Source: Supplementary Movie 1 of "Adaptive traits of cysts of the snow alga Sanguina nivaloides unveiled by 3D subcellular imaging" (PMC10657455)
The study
The authors collect red snow from mountain blooms, mainly in the French Alps, and examine the resting cells (cysts) of the alga Sanguina nivaloides, which cannot be cultured. They combine imaging of the snow, electron microscopy of the cells, and chemical and physiological measurements.

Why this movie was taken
It is part of the first description of the cysts in their natural setting, before sampling. Melting red snow was viewed with a 100x field digital microscope (MaxSee), in colour and without added stain. The cysts are red to orange from their own carotenoid pigments, including astaxanthin; they have no flagella and average about 19 µm across. The snow also contains ice grains, liquid meltwater (about 16% by mass, measured 10 cm below the surface), air, dust and debris. Single view. Frame interval, playback speed and scale are not stated, nor is whether the microscope was held by hand. The exact site of this clip is not stated; it is probably the main bloom at Vallon Roche Noire, about 2300 m altitude.

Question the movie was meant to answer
Where are the red cysts in relation to the ice grains and liquid water, and do they change position over time?

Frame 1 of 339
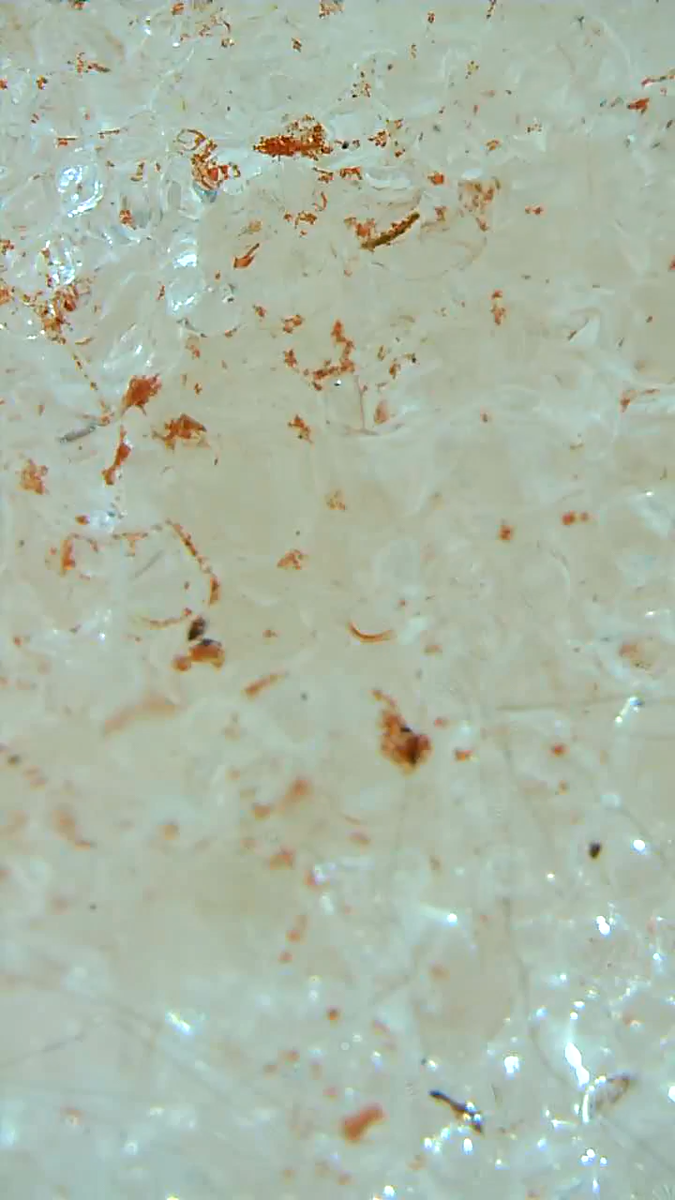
The cysts of *Sanguina nivaloides* are sitting out the melt season as non-swimming resting cells, gathered mainly in the spaces between ice grains rather than spread evenly through the snow. Their own astaxanthin-rich carotenoids make them visible: red-orange clumps, angular patches and beaded chains, several of which curve as if tracing the edges of rounded, translucent grains. The clearer grain interiors look largely free of pigment, although one view through transparent ice cannot exclude cells lying above or below a grain. Some cysts also crowd against dark or fibrous debris, which probably traps them as water drains past.

In wet snow, meltwater coats the grains and collects where they meet, so it is the likely habitat here, supplying dissolved nutrients and carbon dioxide. In snow algae generally, carotenoids held in cytoplasmic lipid droplets screen the chloroplast from intense light, and absorbed sunlight may warm and melt adjacent ice. Lacking flagella, cysts should shift only if flowing water, moving air–water surfaces or settling grains carry them. The movie will test whether they stay put or are carried along. This single frame gives their arrangement but no motion; individual cells, about 19 µm across, are mostly merged into aggregates, so their physiological state cannot be judged.

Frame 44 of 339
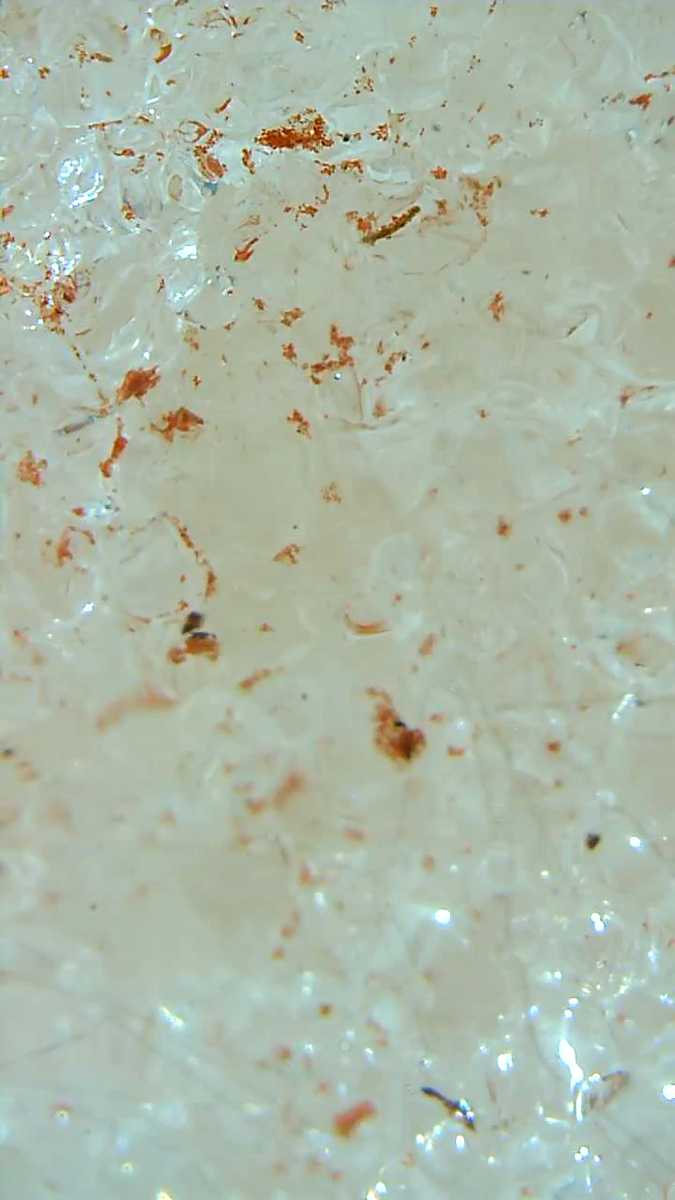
Meltwater is already carrying a few cysts while most stay lodged among the ice grains. The large clumps, the chain beside the rounded grain and the debris-bound aggregates keep their neighbours; their slight common shift is movement of the whole view and says nothing about the cells. Locally, the banded aggregate next to the large upper clump first spreads toward it, then opens, and a piece moves off into the clear gap between them. Right of the centre, a small pigmented fragment travels on a smooth, curved path for several times its own length, slowing as it nears a short chain of cysts with a dark tip. Upstream, among the upper-left grains, other small pieces shift and a new patch of pigment collects at a grain edge.

The continuous path, with neighbouring cysts left untouched, fits passive transport: water in connected pores carries loose cysts while capillary forces and narrow pores probably hold others. The patch beyond the crescent-shaped aggregate only swells in place, so refraction or a change in depth is enough to explain it. Nothing here suggests swimming, which these cysts, lacking flagella, could not do.

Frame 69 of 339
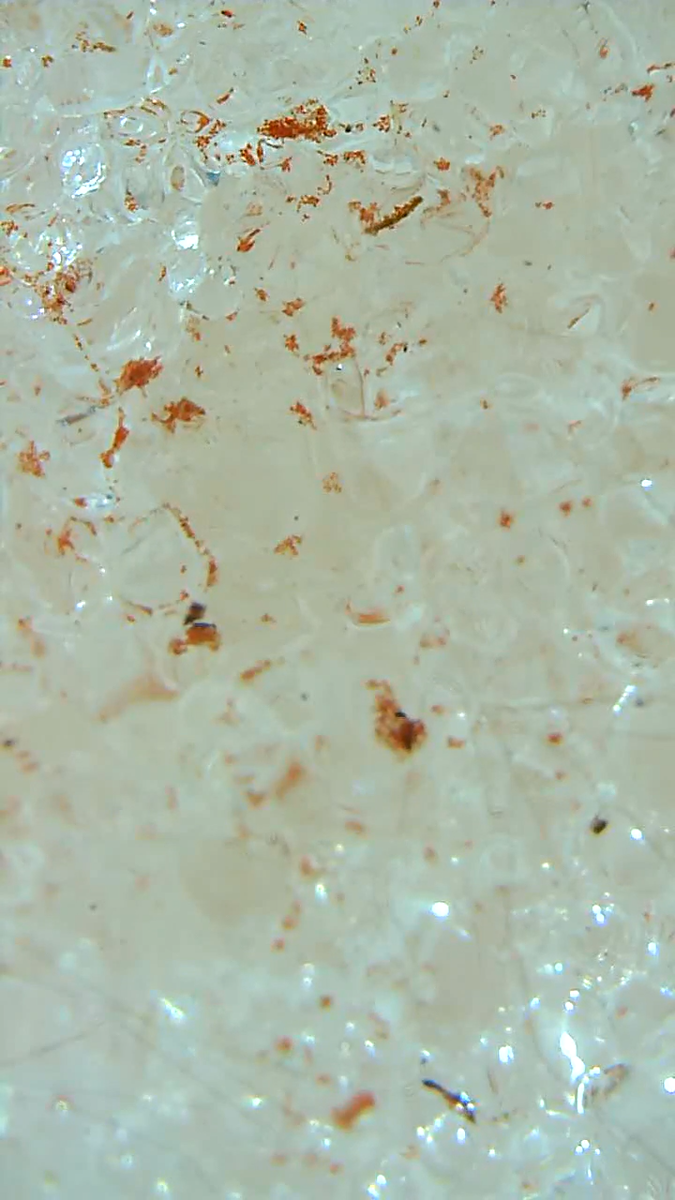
Flowing meltwater now breaks up one loose group of cysts and starts carrying it along the clear gap below the large upper clump, while most of the population stays in place. The piece that had already entered the gap thins out and is lost. The pigmented group at the upstream edge of the gap then gathers into a dense patch, shifts into the gap and breaks into separate pieces strewn along it; by the end the foremost piece has reached the far side, at the edge of a large clear grain. The neighbouring clump, the beaded chains and the debris-bound cysts keep their arrangement, so this is local transport rather than settling of the whole snow.

Cysts that gather and then scatter this way are probably only loosely associated: a film of water could hold them at its edge until the flow or the film's shape changes and lets them go. Lensing by a shifting water surface might exaggerate the compact stage, but pieces that advance frame by frame along the same route are real displacement.

Right of the centre, the travelling fragment slows and comes to rest beside the dark-tipped chain, so a moving cyst group can also be caught again. The crescent-shaped aggregate mainly pales, which may be purely optical.

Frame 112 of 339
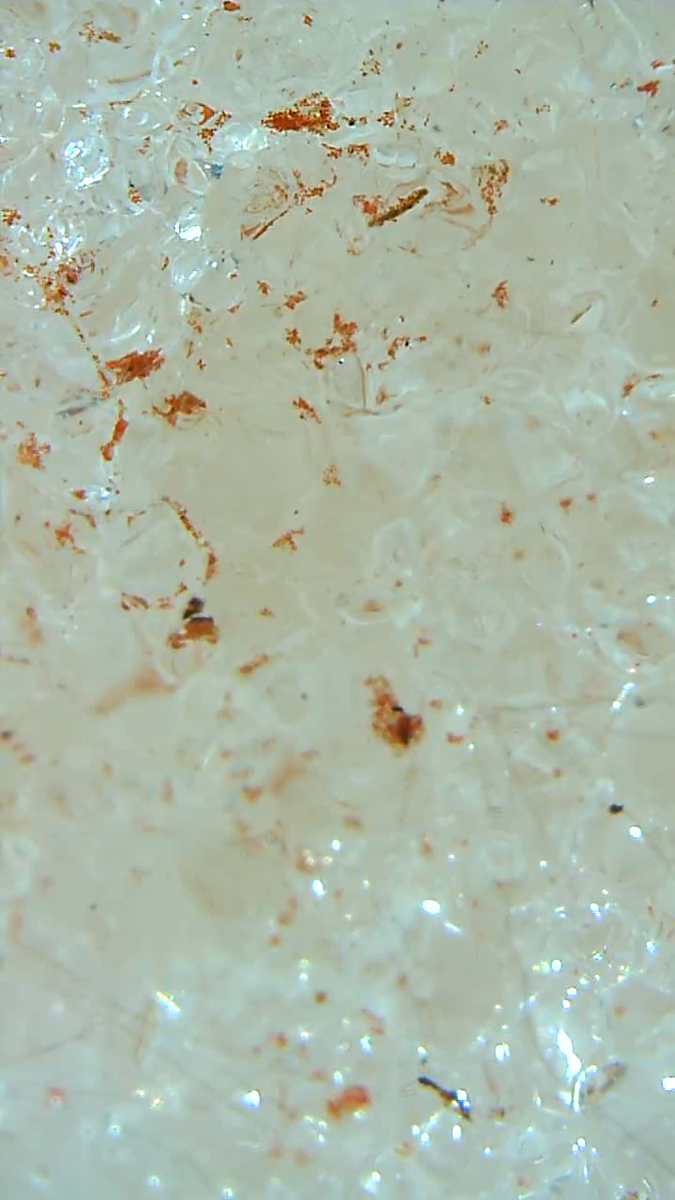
The meltwater carries groups of cysts through the gap below the large upper clump, around the edge of the large clear grain and into the pore beneath it. Two pieces make the whole trip in turn, the first in about ten frames and the second in about fifteen. Each rounds the grain edge, turns down and joins the cysts already lodged there, while the upstream group that supplied the gap is largely used up. Movement along one route and capture at one place fit a narrow water stream over the ice that loses its load where the passage tightens, probably in thin films or grain contacts.

Between the two arrivals, the lower part of the pore changes within a few frames: a bright glint flashes, the compact patch stretches into a narrow streak, and a faint, lacy sheet of pigment appears beside it and stays. Nothing is seen travelling into that part, so a water or bubble surface that moved and bent the view of cysts already there is at least as likely as their rearrangement.

A dark particle far from this pore creeps and turns relative to its neighbours, so passive transport is not confined to one place. The left-hand clump begins to spread sideways at its left end, but most chains and debris-bound cysts stay anchored.

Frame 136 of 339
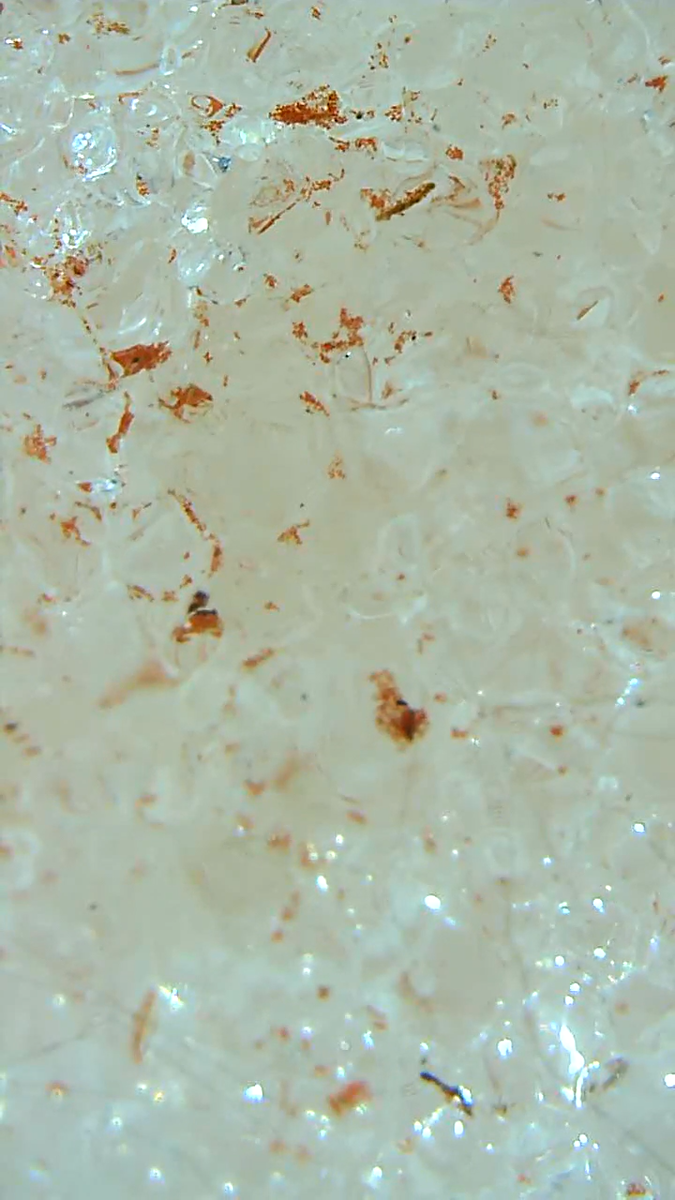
The stream through the gap below the large upper clump has almost stopped carrying cysts, and the pore beneath it holds the layout it reached in the last interval. The angled lines, the patch beside them, the beaded chains and the debris-bound aggregates all keep their neighbours. This is expected if the upstream supply of loose cysts has been used up, or if the flow has slackened, while thin films and narrow grain contacts hold those that arrived.

A few loose items still move or change elsewhere. Below the pore, a slender fragment appears and slides on for a few frames. Early on, a slender pigmented fragment appears above and to the left of the large upper clump, then broadens and remains there. The isolated dark particle that crept earlier shrinks steadily through the interval and is almost gone at its end; it has probably turned edge-on, sunk or slid behind the grain edge rather than been swept away at once.

Among the lower grains, a faint streak gradually becomes more strongly coloured. This is more likely clearer optics or a change in depth than new pigment, since carotenoid synthesis is far slower.

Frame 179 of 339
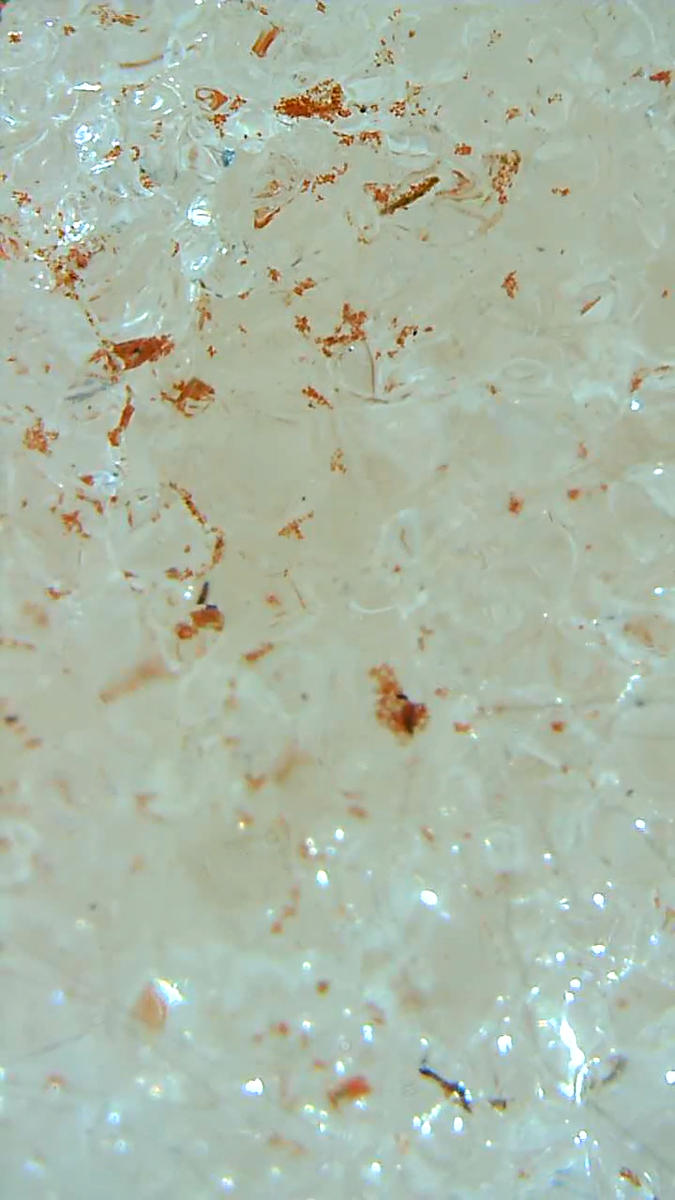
Meltwater carries a new batch of cysts through the gap below the large upper clump while most of the population stays anchored. Around the middle of the interval, cysts collect at the upstream side of the gap, round up, stretch into a string and cross it in about twenty frames, leaving only a few dots. Downstream, a slender fragment leaves the neighbourhood of the pore and can be followed as it slides away below it. Near the elongated debris, a thin, pale flake with one dark edge, not a cyst, drifts steadily past the anchored pigment. A lifeless flake moving like the cysts supports passive carriage by water. Pigmented patches also build up beneath a bright, rounded surface among the upper-left grains.

Late on, water surfaces probably shift at two sites. New glints appear beside the debris-bound aggregate as its dark particle narrows to a sliver, its pigment separates into two lobes, and cysts strung along the lower rim of the rounded grain draw together into one bunch. A retreating film could pull them together this way, so debris and grain rims hold cysts only conditionally. In the pore, the lower streak shortens into a compact hook.

Among the lower grains, the faint streak broadens into a diamond, strengthens and then pales. This reversal supports lensing or a change in depth over new pigment.

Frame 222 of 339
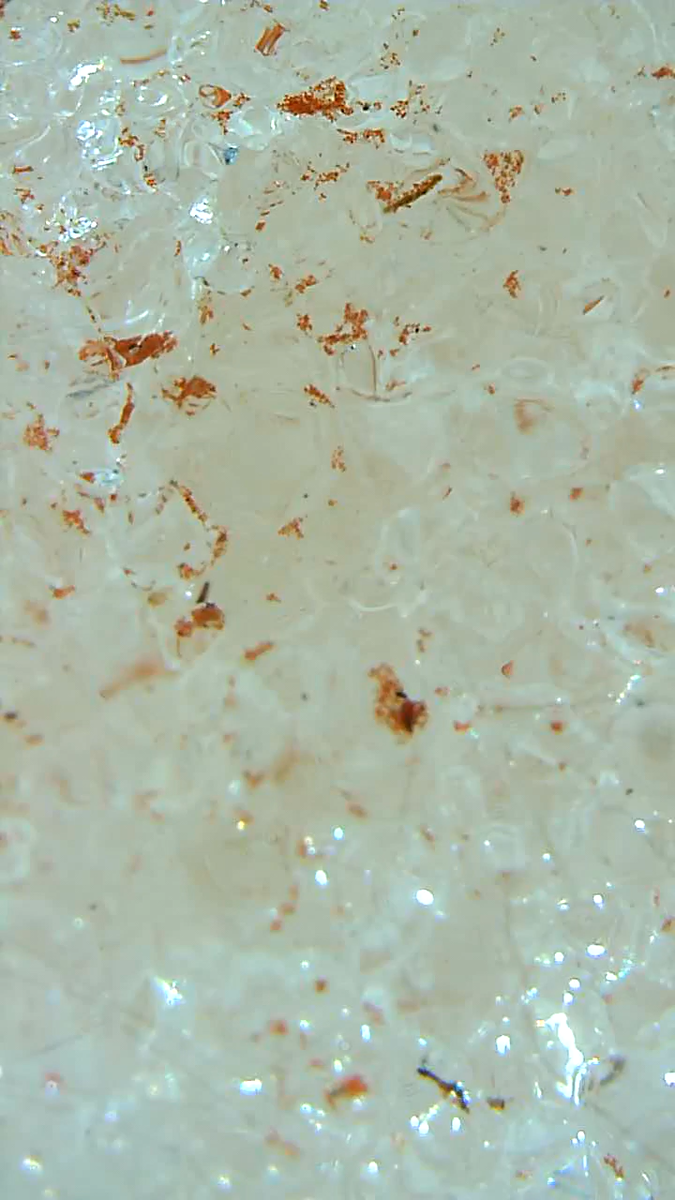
The water stream delivers another piece to the pore below the large upper clump, while the lower end of that pore suddenly shows far less pigment. At the start, the compact hook breaks into short, separate pieces within one frame step, and these then barely move. No cysts are seen leaving, and the tracked pieces of earlier intervals needed ten frames or more to cross this pore, so a water or bubble surface that jumped and hid part of the group is more likely than removal. Soon after, a slender piece comes through the gap, rounds the edge of the large clear grain, turns down and joins the cysts lodged there after about thirty frames. It moves into the pore by the same route as before, only more slowly, so the stream has probably weakened without stopping.

The triangular aggregate near the elongated debris gradually fills out, and the left end of the left-hand clump widens. Both could reflect cysts arriving or existing cysts being uncovered. The pale flake near the debris slides on and fades from view. Late on, a faint patch emerges among the right-hand grains, while the lower diamond vanishes early, consistent with lensing or a change in depth, although removal of cysts is also possible. Most chains and debris-bound cysts keep their neighbours.

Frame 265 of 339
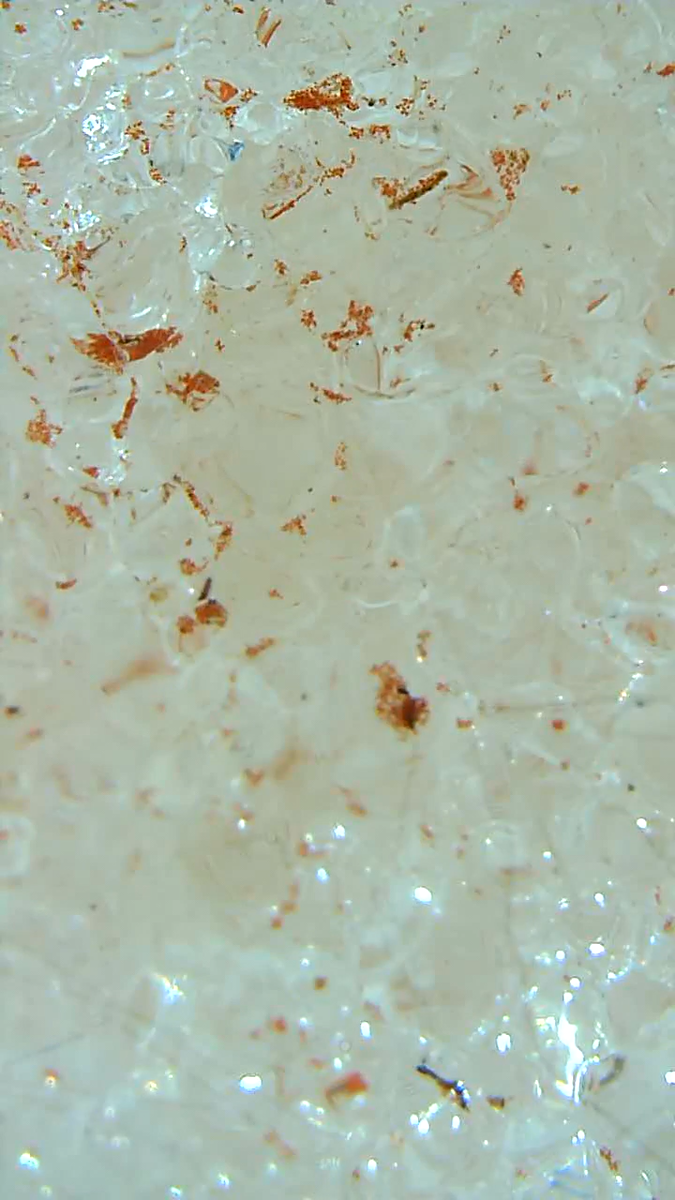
A water or bubble surface near the rearranged pore probably snaps to a new shape, and the view of its cysts changes at once. The short pieces left by the earlier breakup hold still for most of the interval. Late on, a lacy, roughly triangular sheet with a dense pigmented edge replaces them within one frame step and then persists. In that same step the streaked fragment above the large upper clump narrows, and a thin, dark, curved line, probably the edge of a film or bubble, appears among the grains beside the gap and fades over the next frames. The sheet returns in nearly the form it had before the hook broke up, and no cysts are seen travelling to it, whereas tracked pieces took many frames to cover such a distance. Most of these cysts had therefore probably been there all along, hidden by refraction, though a moving contact line may have shifted some.

The left-hand clump changes more gradually. Its left end fans out in streaks and fills in, consistent with cysts drawn into a thin water film or uncovered by it. The faint patch among the right-hand grains bends into a curved streak and then fades, favouring lensing over lasting deposition. The beaded chains and large debris-bound aggregate keep their neighbours.

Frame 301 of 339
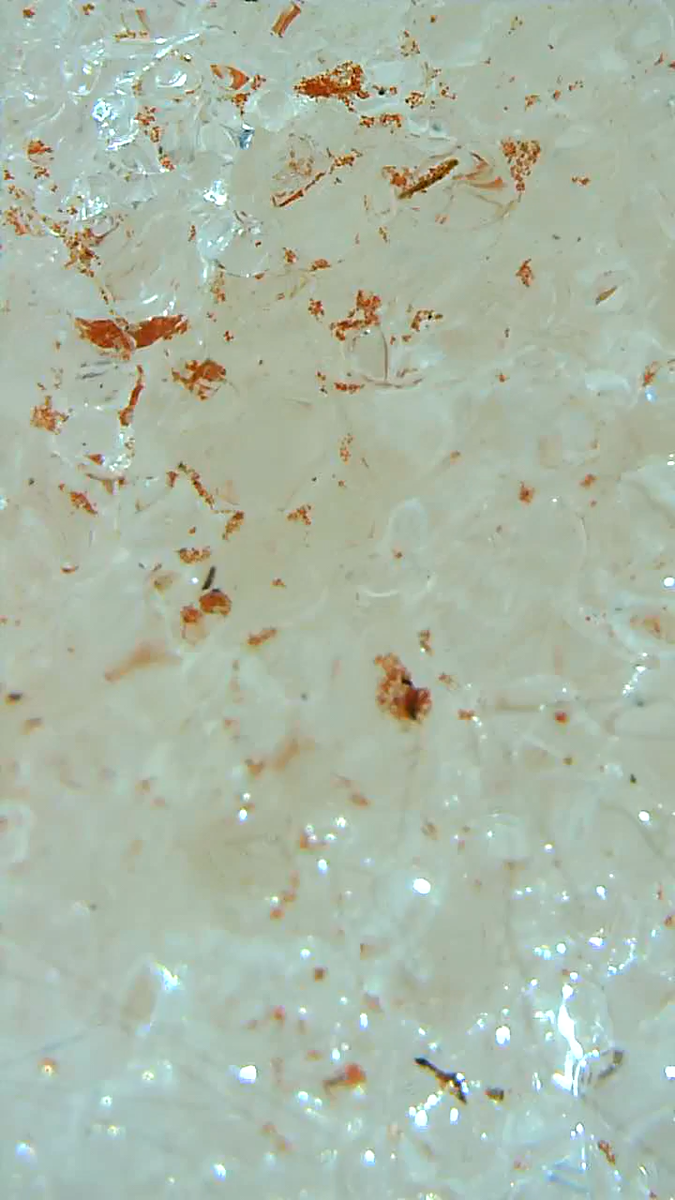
Capillary forces probably still hold most cysts in place, while slow changes in the liquid films reshape a few groups. The lacy sheet and its dense edge in the rearranged pore persist throughout, so the last abrupt change has given way to another quiet phase.

The left-hand clump keeps evolving gradually: its streaked left end and the narrow dark seam along its middle fill with pigment, mostly in the first half of the interval, and then hold. Cysts may be packing into a wedge of water between grains, or a moving film may be uncovering cysts already there; pigment synthesis is too slow to explain it. The angular group just below becomes more ragged and open, and the lower end of the beaded chain loses some continuity, so even contacts that looked secure can loosen locally.

The large debris-bound aggregate and most other groups keep their neighbours. I see no self-propelled movement, as expected for cysts without flagella.

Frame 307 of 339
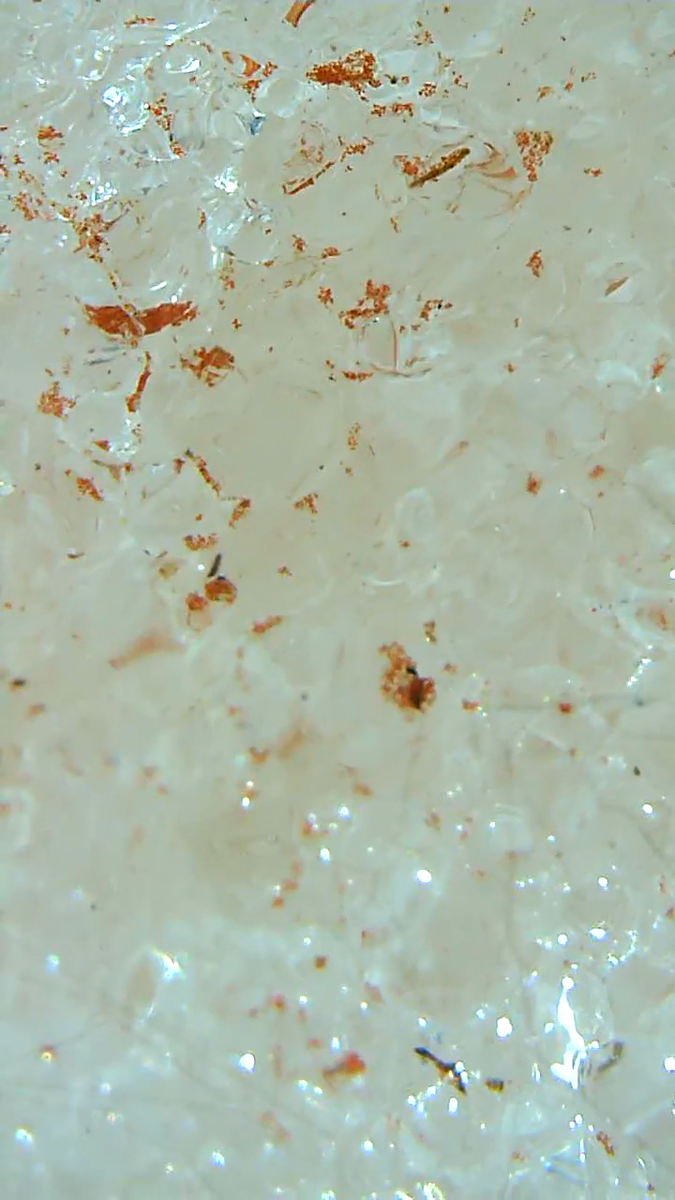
Most cysts stay held among the ice grains over this short interval. All the aggregates shift together with the grains and debris, in a pattern that fits a slight turn of the whole view, so this is not transport of cells through the snow. The left-hand clump keeps its filled seam and streaked end. The angular group below it keeps its pale gaps, and the lacy sheet in the rearranged pore keeps its dense edge. The one local change is in the compact pigmented patch just upstream of the gap below the large upper clump, which narrows by roughly a fifth. It lies among curved, bright surfaces, so the turning view could look through them differently, though a thinning film is also possible.

The liquid films around the other groups are therefore probably between adjustments, with capillary forces and narrow grain contacts holding the cysts. This fits the earlier alternation of quiet phases and abrupt local changes, though a few frames are too short to exclude slow drainage or melting. The stillness is also expected of cysts without flagella, but it says nothing about whether they are metabolically active.

